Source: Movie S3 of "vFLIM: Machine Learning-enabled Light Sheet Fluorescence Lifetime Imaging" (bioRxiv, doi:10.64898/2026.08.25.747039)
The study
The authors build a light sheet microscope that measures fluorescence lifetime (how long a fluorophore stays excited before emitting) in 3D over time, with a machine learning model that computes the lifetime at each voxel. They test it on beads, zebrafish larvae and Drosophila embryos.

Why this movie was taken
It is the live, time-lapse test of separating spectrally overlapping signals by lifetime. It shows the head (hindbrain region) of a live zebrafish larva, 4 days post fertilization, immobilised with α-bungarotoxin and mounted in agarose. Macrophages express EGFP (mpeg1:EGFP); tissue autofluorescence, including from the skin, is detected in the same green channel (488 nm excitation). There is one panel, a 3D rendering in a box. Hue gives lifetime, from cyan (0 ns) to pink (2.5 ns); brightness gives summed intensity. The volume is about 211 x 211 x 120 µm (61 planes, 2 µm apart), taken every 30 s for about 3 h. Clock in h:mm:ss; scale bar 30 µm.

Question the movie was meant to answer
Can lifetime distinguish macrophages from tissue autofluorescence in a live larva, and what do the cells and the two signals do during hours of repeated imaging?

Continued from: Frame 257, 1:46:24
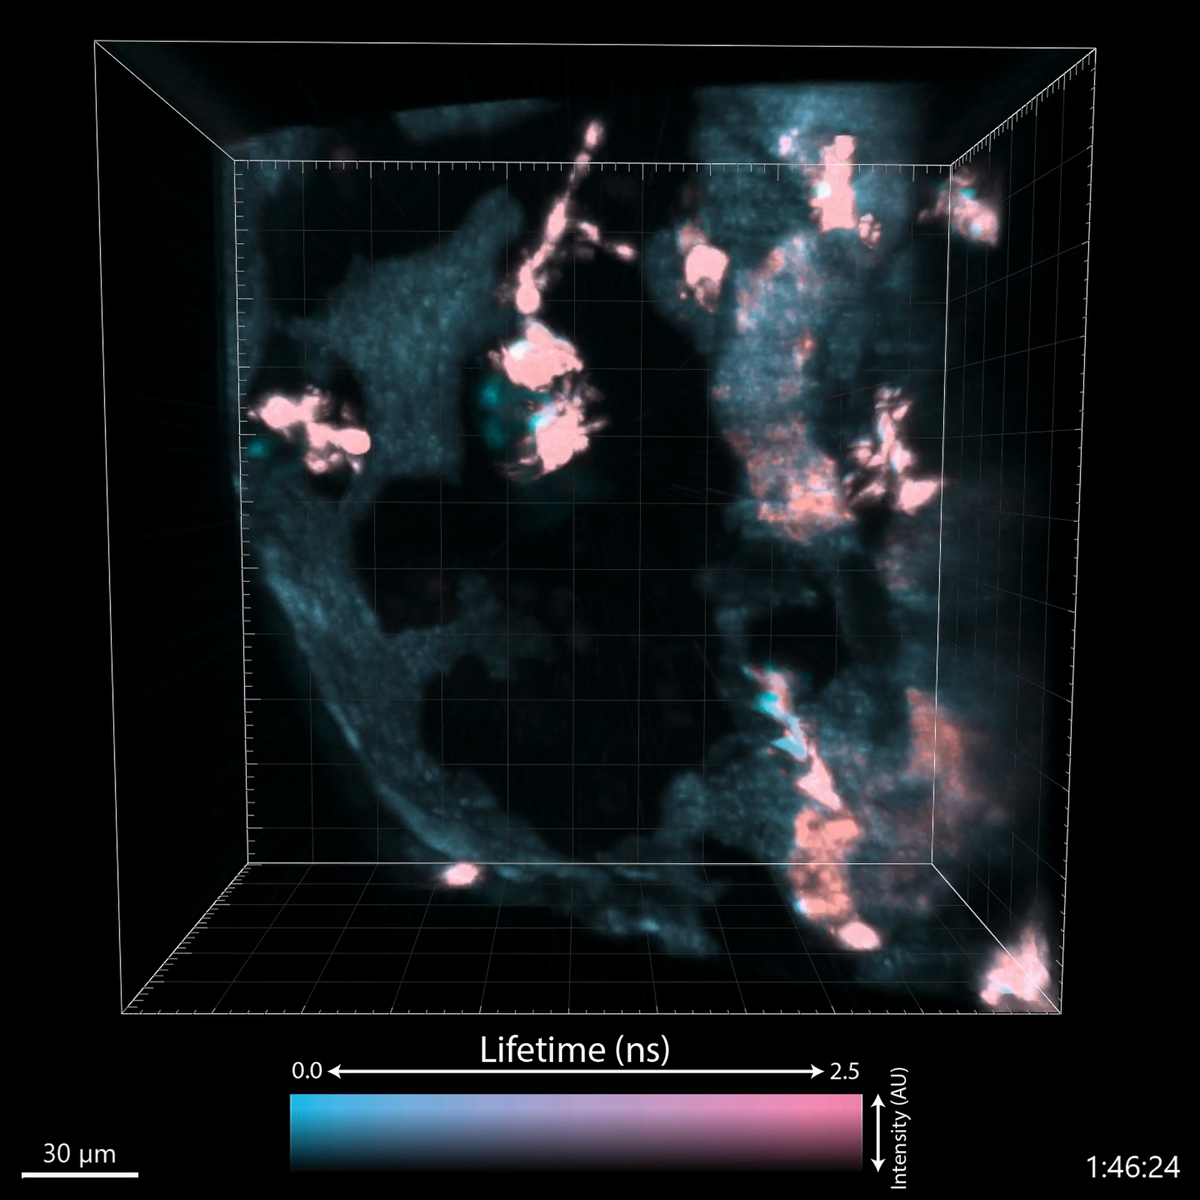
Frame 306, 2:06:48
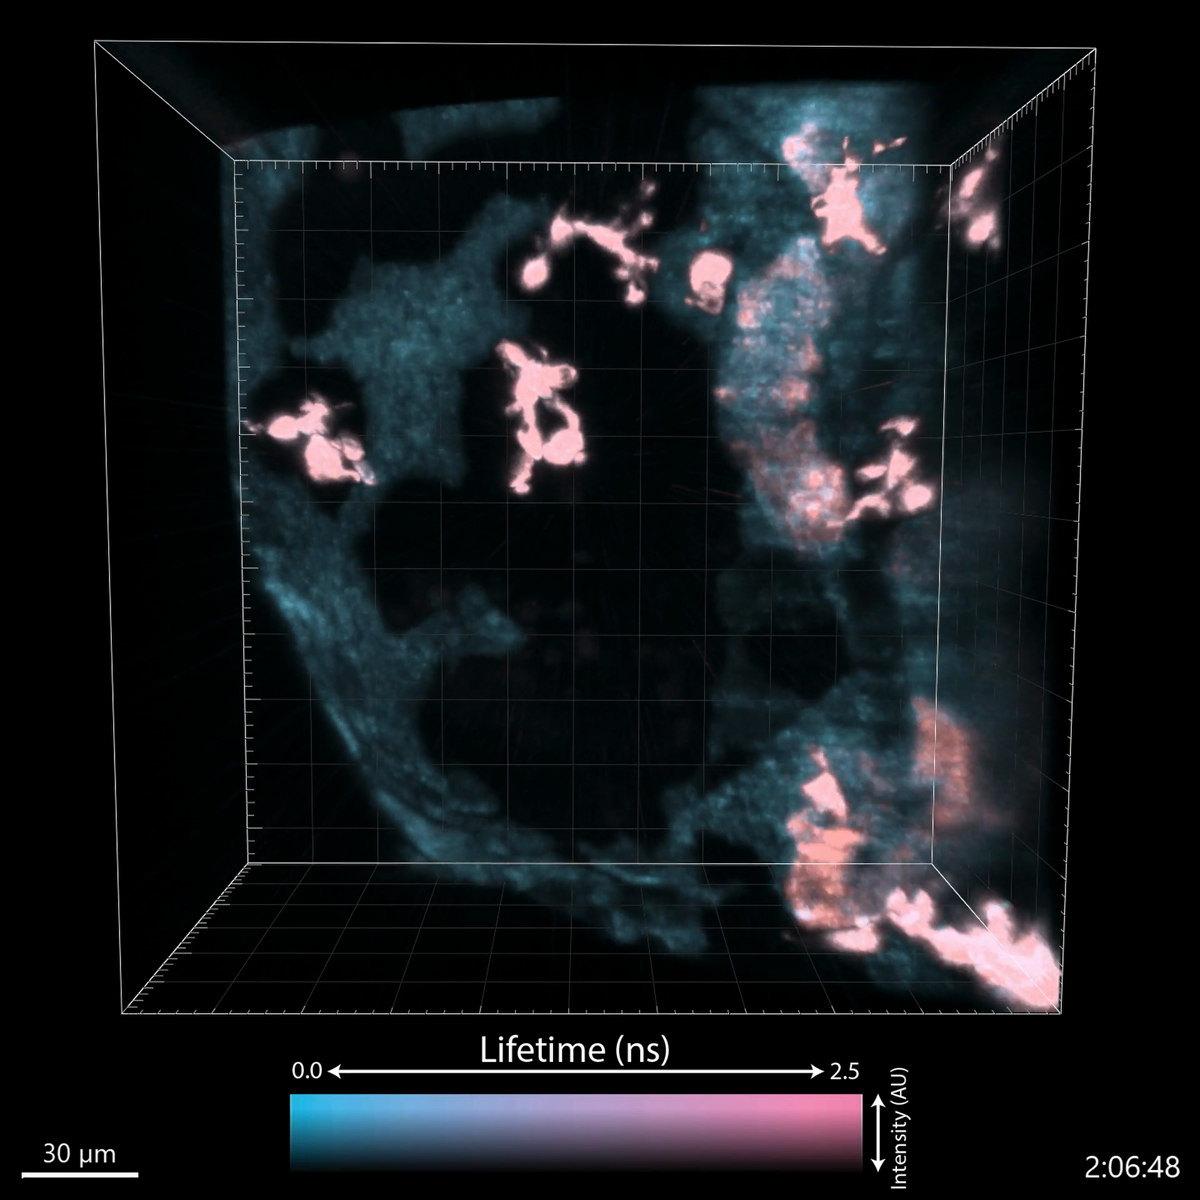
The macrophages again move cytoplasm into processes laid out earlier, and the tethered cell now turns onto its side branch. That branch lengthens toward the blocky cell by 1:52 and thickens by 1:56 as the upper arm shrinks, leaving an arched body with a forked tip and the bulb still attached. One actin-driven front probably outcompeted the other.

The oval cell and its spiky neighbour look separate at 1:52, then are joined by a bridge at 1:56 and by two arms around a dark gap from 1:59. This persistent link suggests contact, but overlap in depth remains possible and one label cannot show fusion.

From the lower corner, long-lifetime signal spreads to about 50 µm, probably one or more macrophages crawling in. The blocky cell's dim lobe becomes a rounded, ring-like compartment, favouring a vacuole.

The small cell below the curved sheet flickers out and back again, as expected at the volume's edge. The short-lifetime sheets now reshape visibly: the isolated patch narrows one corner into an arm about 18 µm long, while a finger of the neighbouring sheet changes outline separately. Such local changes suggest remodelling pigment cells more than a tilt of the whole tissue.

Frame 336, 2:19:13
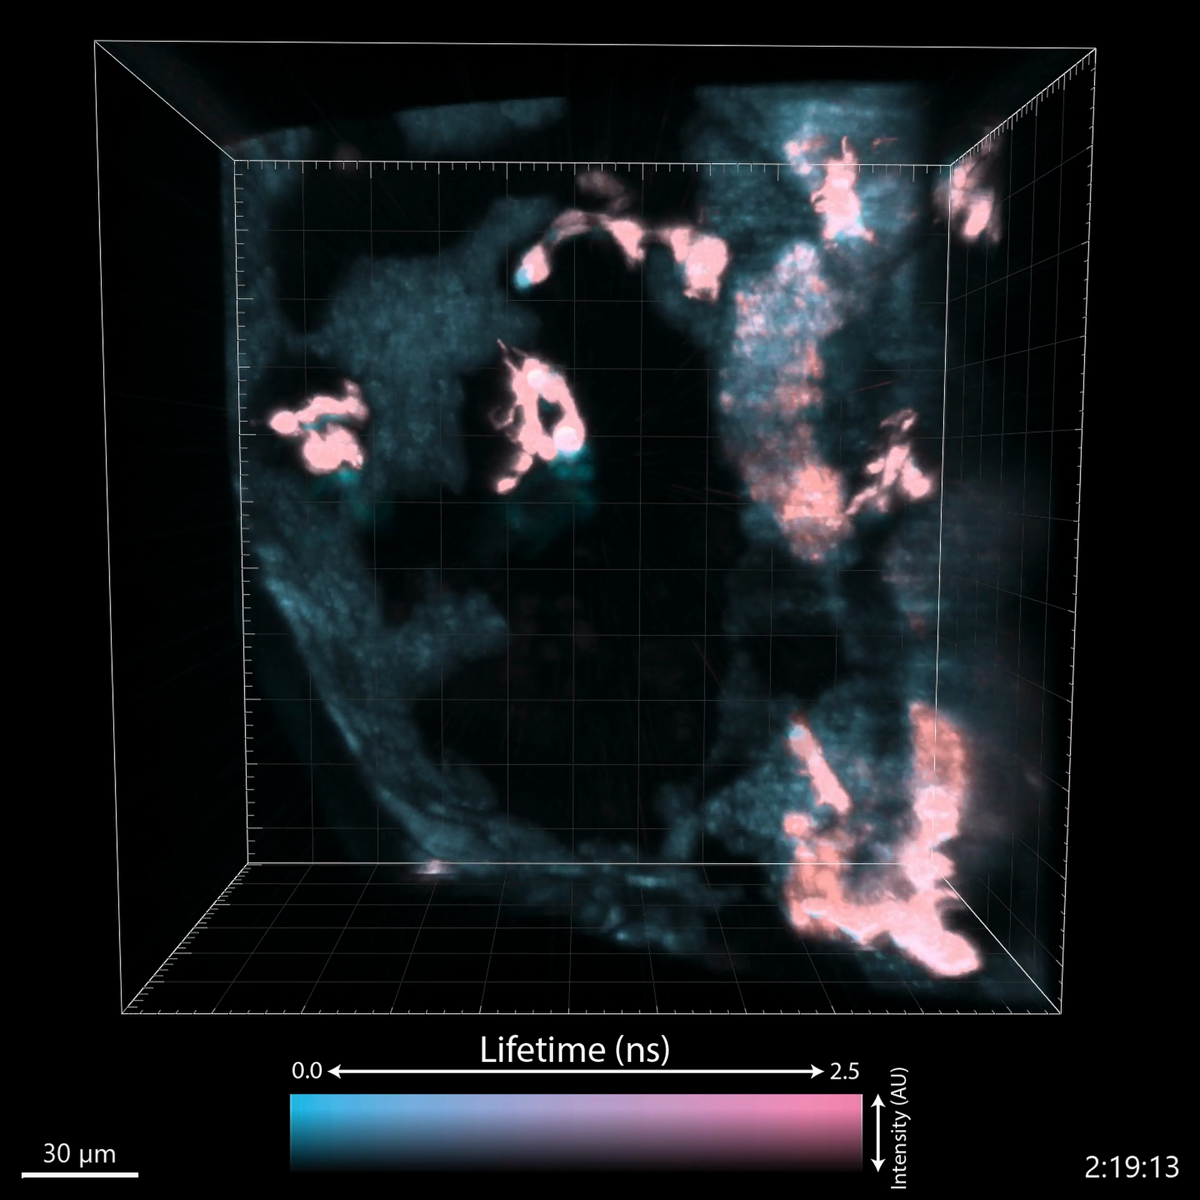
The large macrophage mass at the lower corner crawls inward and then turns. Its rear starts to leave the corner at about 2:09 and lies some 20 µm inward by 2:19, while its front joins the signal over the neighbouring sheet. A side lobe bulges at about 2:10-2:12, retreats by 2:14, then regrows and advances about 15 µm to the dim long-lifetime patch in the last three to four minutes. Rear actomyosin contraction probably drives cytoplasm into this new actin-rich front, though several overlapping cells could be involved. Nearby, a small macrophage stays compact with a thin tip; its stretched look at 2:19 comes with a short-lifetime copy and is probably motion, not extension.

The tethered cell's branch and a lobe of the blocky cell meet by about 2:15 and the link thickens, suggesting renewed contact without proving fusion. The blocky cell keeps a hollow in its lower lobe, so a vacuole remains likely. The central pair stays linked around its gap, favouring stable contact or one looped cell.

Short-lifetime smears beside several cells at 2:17-2:19 repeat the earlier probable motion or measurement error; the sheets keep dimming.

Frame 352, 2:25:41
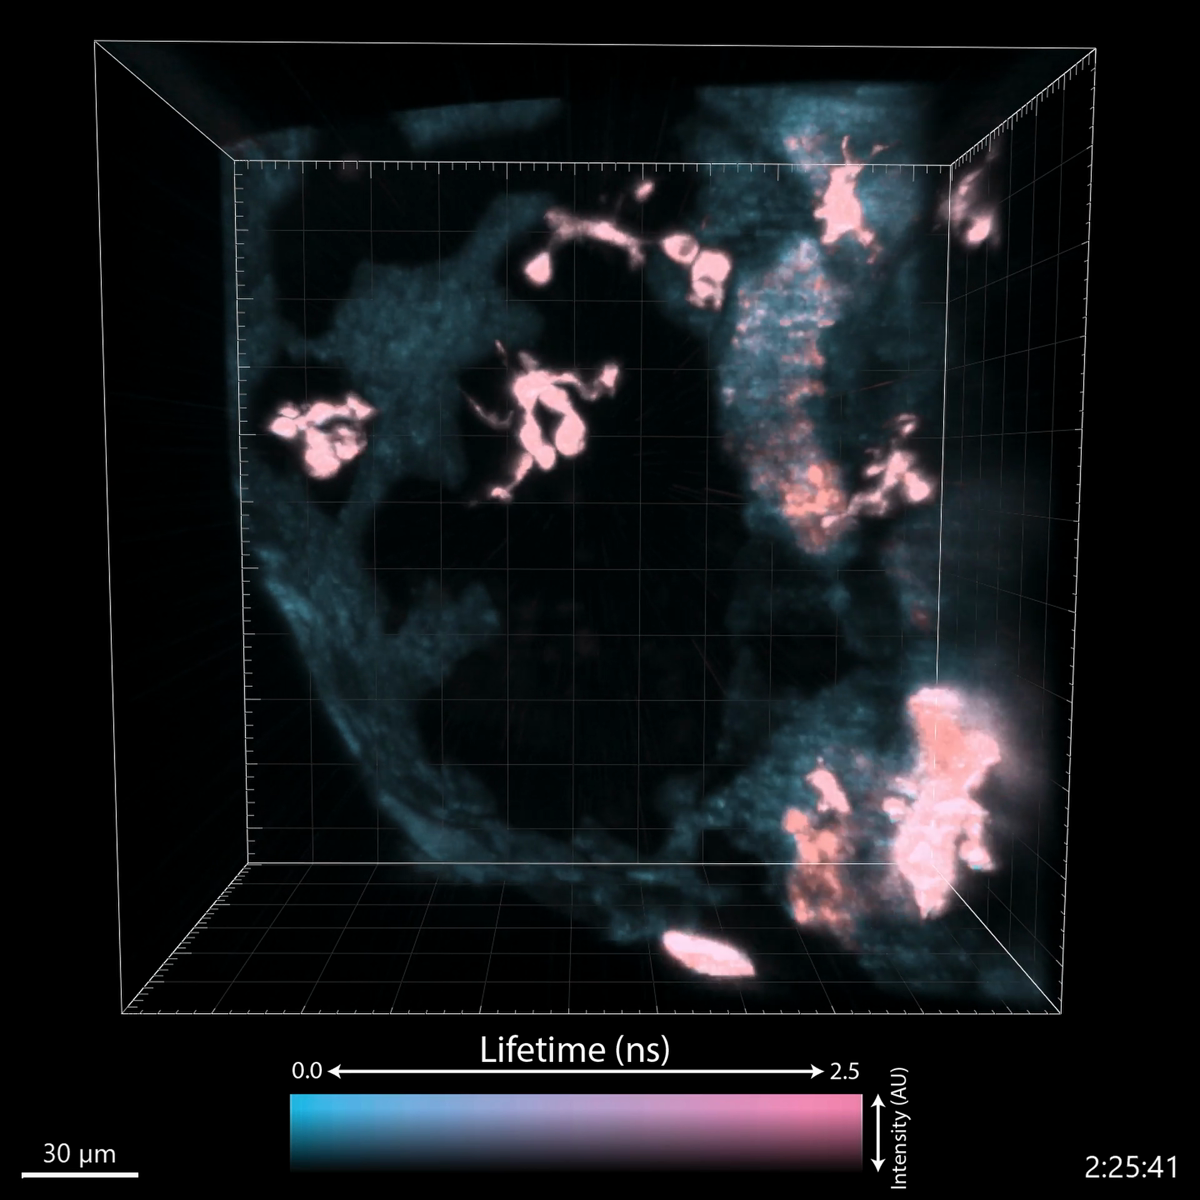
The large macrophage mass at the lower corner now withdraws its rear and gathers in the lobe it had sent along the dim long-lifetime patch. The arm crossing the sheet thins by 2:22 and is gone by 2:24, while the front broadens until 2:25. Rear actomyosin contraction probably drives cytoplasm forward, in one cell or several. The mottled long-lifetime signal over the sheet, present since the start, stays behind, so I was probably wrong to treat it as part of the crawling front; it may be a separate cell or autofluorescent material.

The small macrophage beside it stays compact. A smooth spindle about 20 µm long appears below the curved sheet by 2:24, probably a macrophage entering the volume.

The tethered cell loses its visible link to the blocky cell, favouring transient contact over fusion. From about 2:22 the lobe left at the former junction hollows into a ring beside the blocky cell, which keeps rounded hollows of its own; both could be vacuoles. The central pair extends a knob-tipped arm while its loop loosens below.

Short-lifetime smears return briefly at 2:21, again probably motion or measurement error.

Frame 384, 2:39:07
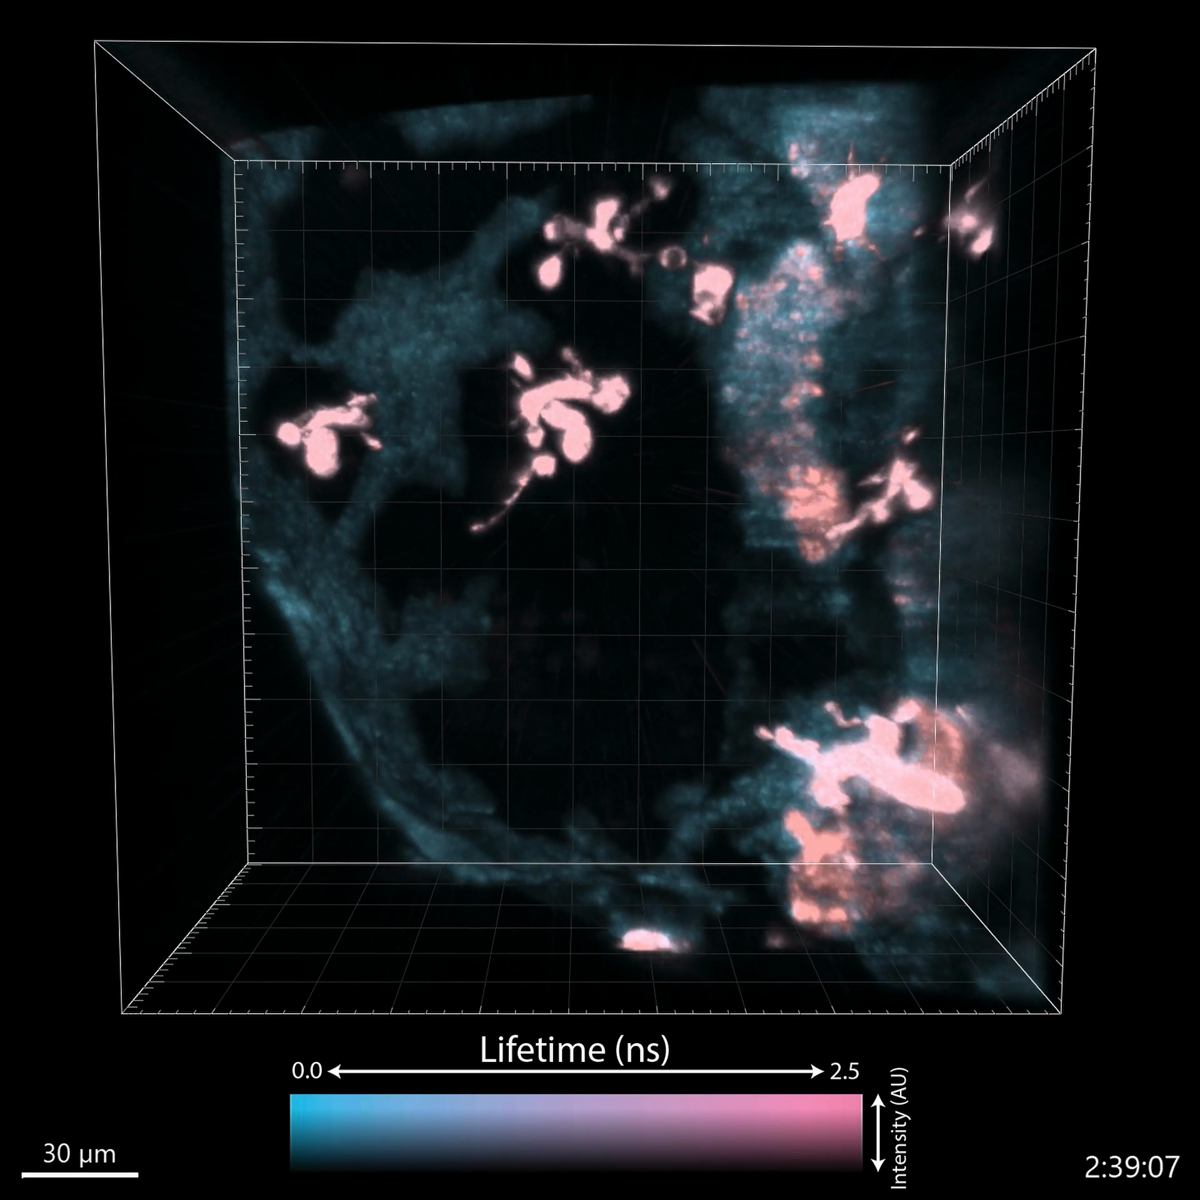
The large macrophage at the lower corner abandons several competing fronts for one. It throws out lobes on several sides until about 2:32, while an arm toward the sheet, begun by 2:30, branches. The outward lobes then retract, and by 2:39 the cell is a branched body about 50 µm long. Rear actomyosin contraction probably feeds this actin-rich front. A rounded piece stands apart at 2:32 and is indistinct by 2:39, so several cells could be involved. The dim, mottled patch stays behind, supporting a separate stationary structure.

The tethered cell pulls its arch into a compact lobe, leaving beaded strands. The ring at the former junction, about 6 µm wide, thins its wall and stays in place on one of these strands as the blocky cell separates from it, so it may be a remnant of the tethered cell.

The central pair's loop closes into thick lobes while a beaded tail lengthens. The spindle below the curved sheet changes shape repeatedly, then shrinks after 2:34, probably leaving the volume. The short-lifetime sheets dim further, but the patch keeps its thin upper arm and adds a side lobe, so it is still being reshaped.

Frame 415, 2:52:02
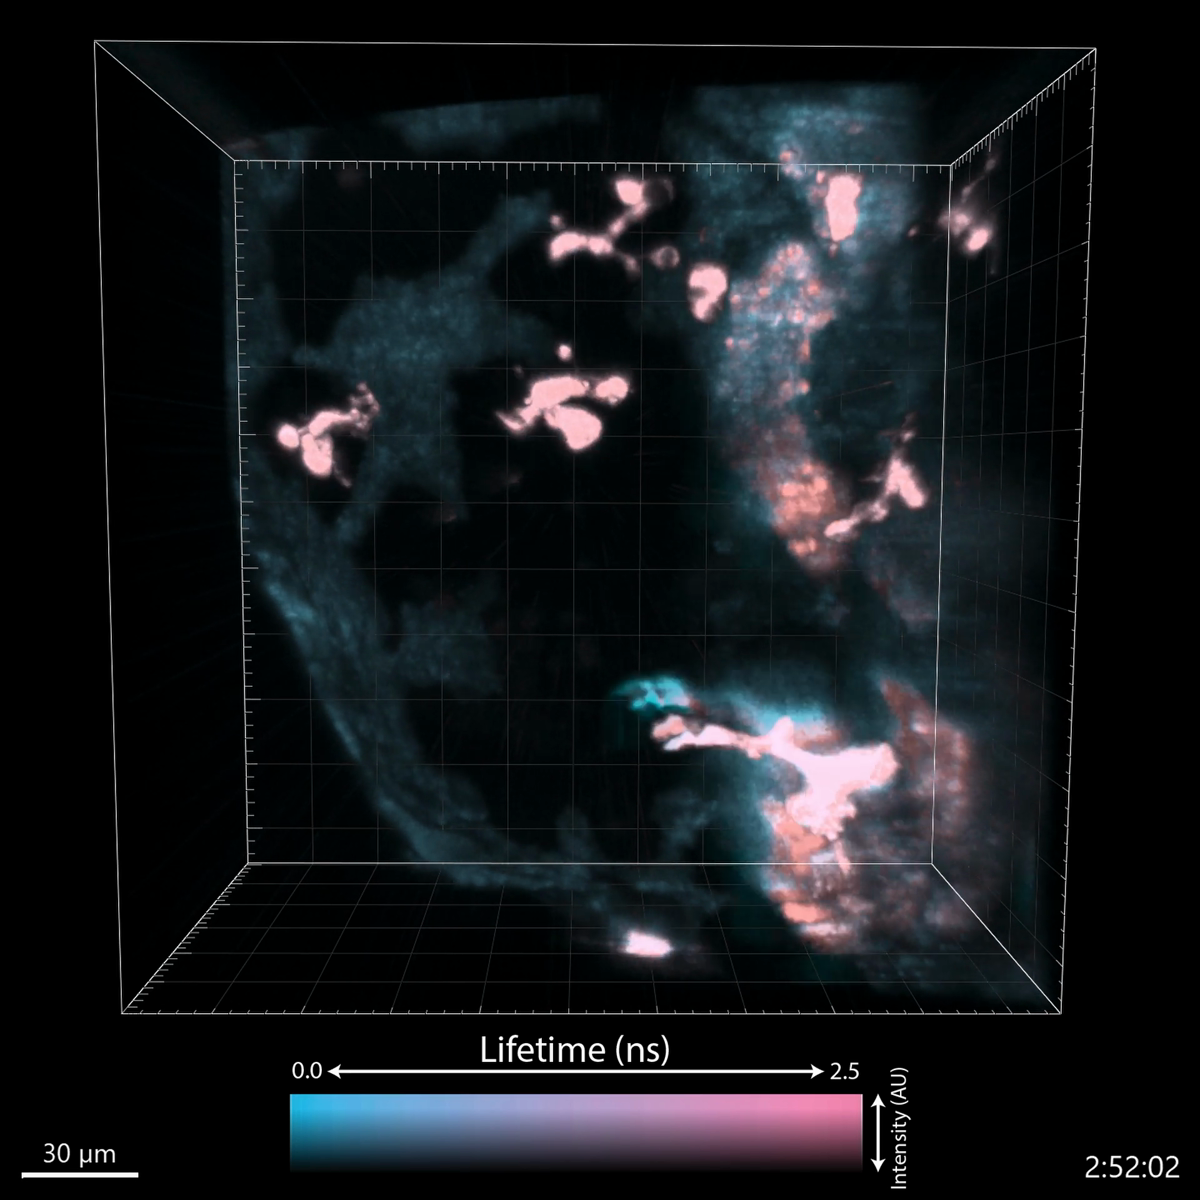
The large macrophage at the lower corner now commits to its inward arm. Its outer lobe withdraws almost 20 µm, mostly by 2:45, while from 2:41 the arm advances about 27 µm, near 2.5 µm/min. The link to a lobe beside the mottled signal thins by 2:49 and is gone by 2:52. Actomyosin contraction probably drives cytoplasm from the losing fronts into the actin-rich winner, though a second cell may be separating. The displaced short-lifetime copy of the arm tip at 2:52 is probably larval motion during the scan.

The tethered cell refills its upper arm, becoming a rod by 2:45 and gathering a bulb at the upper end by 2:52. Between about 2:47 and 2:51 it also draws in the lower bulb that had stayed anchored for two hours, so that attachment has probably released; the thin-walled ring stays put. The central pair loses its beaded tail between 2:41 and 2:45, then compacts.

Below the curved sheet, the spindle stretches to roughly 40 µm by 2:45, then shortens, so it had not left for good as I suggested. The sheets keep their places at less than half their starting brightness.

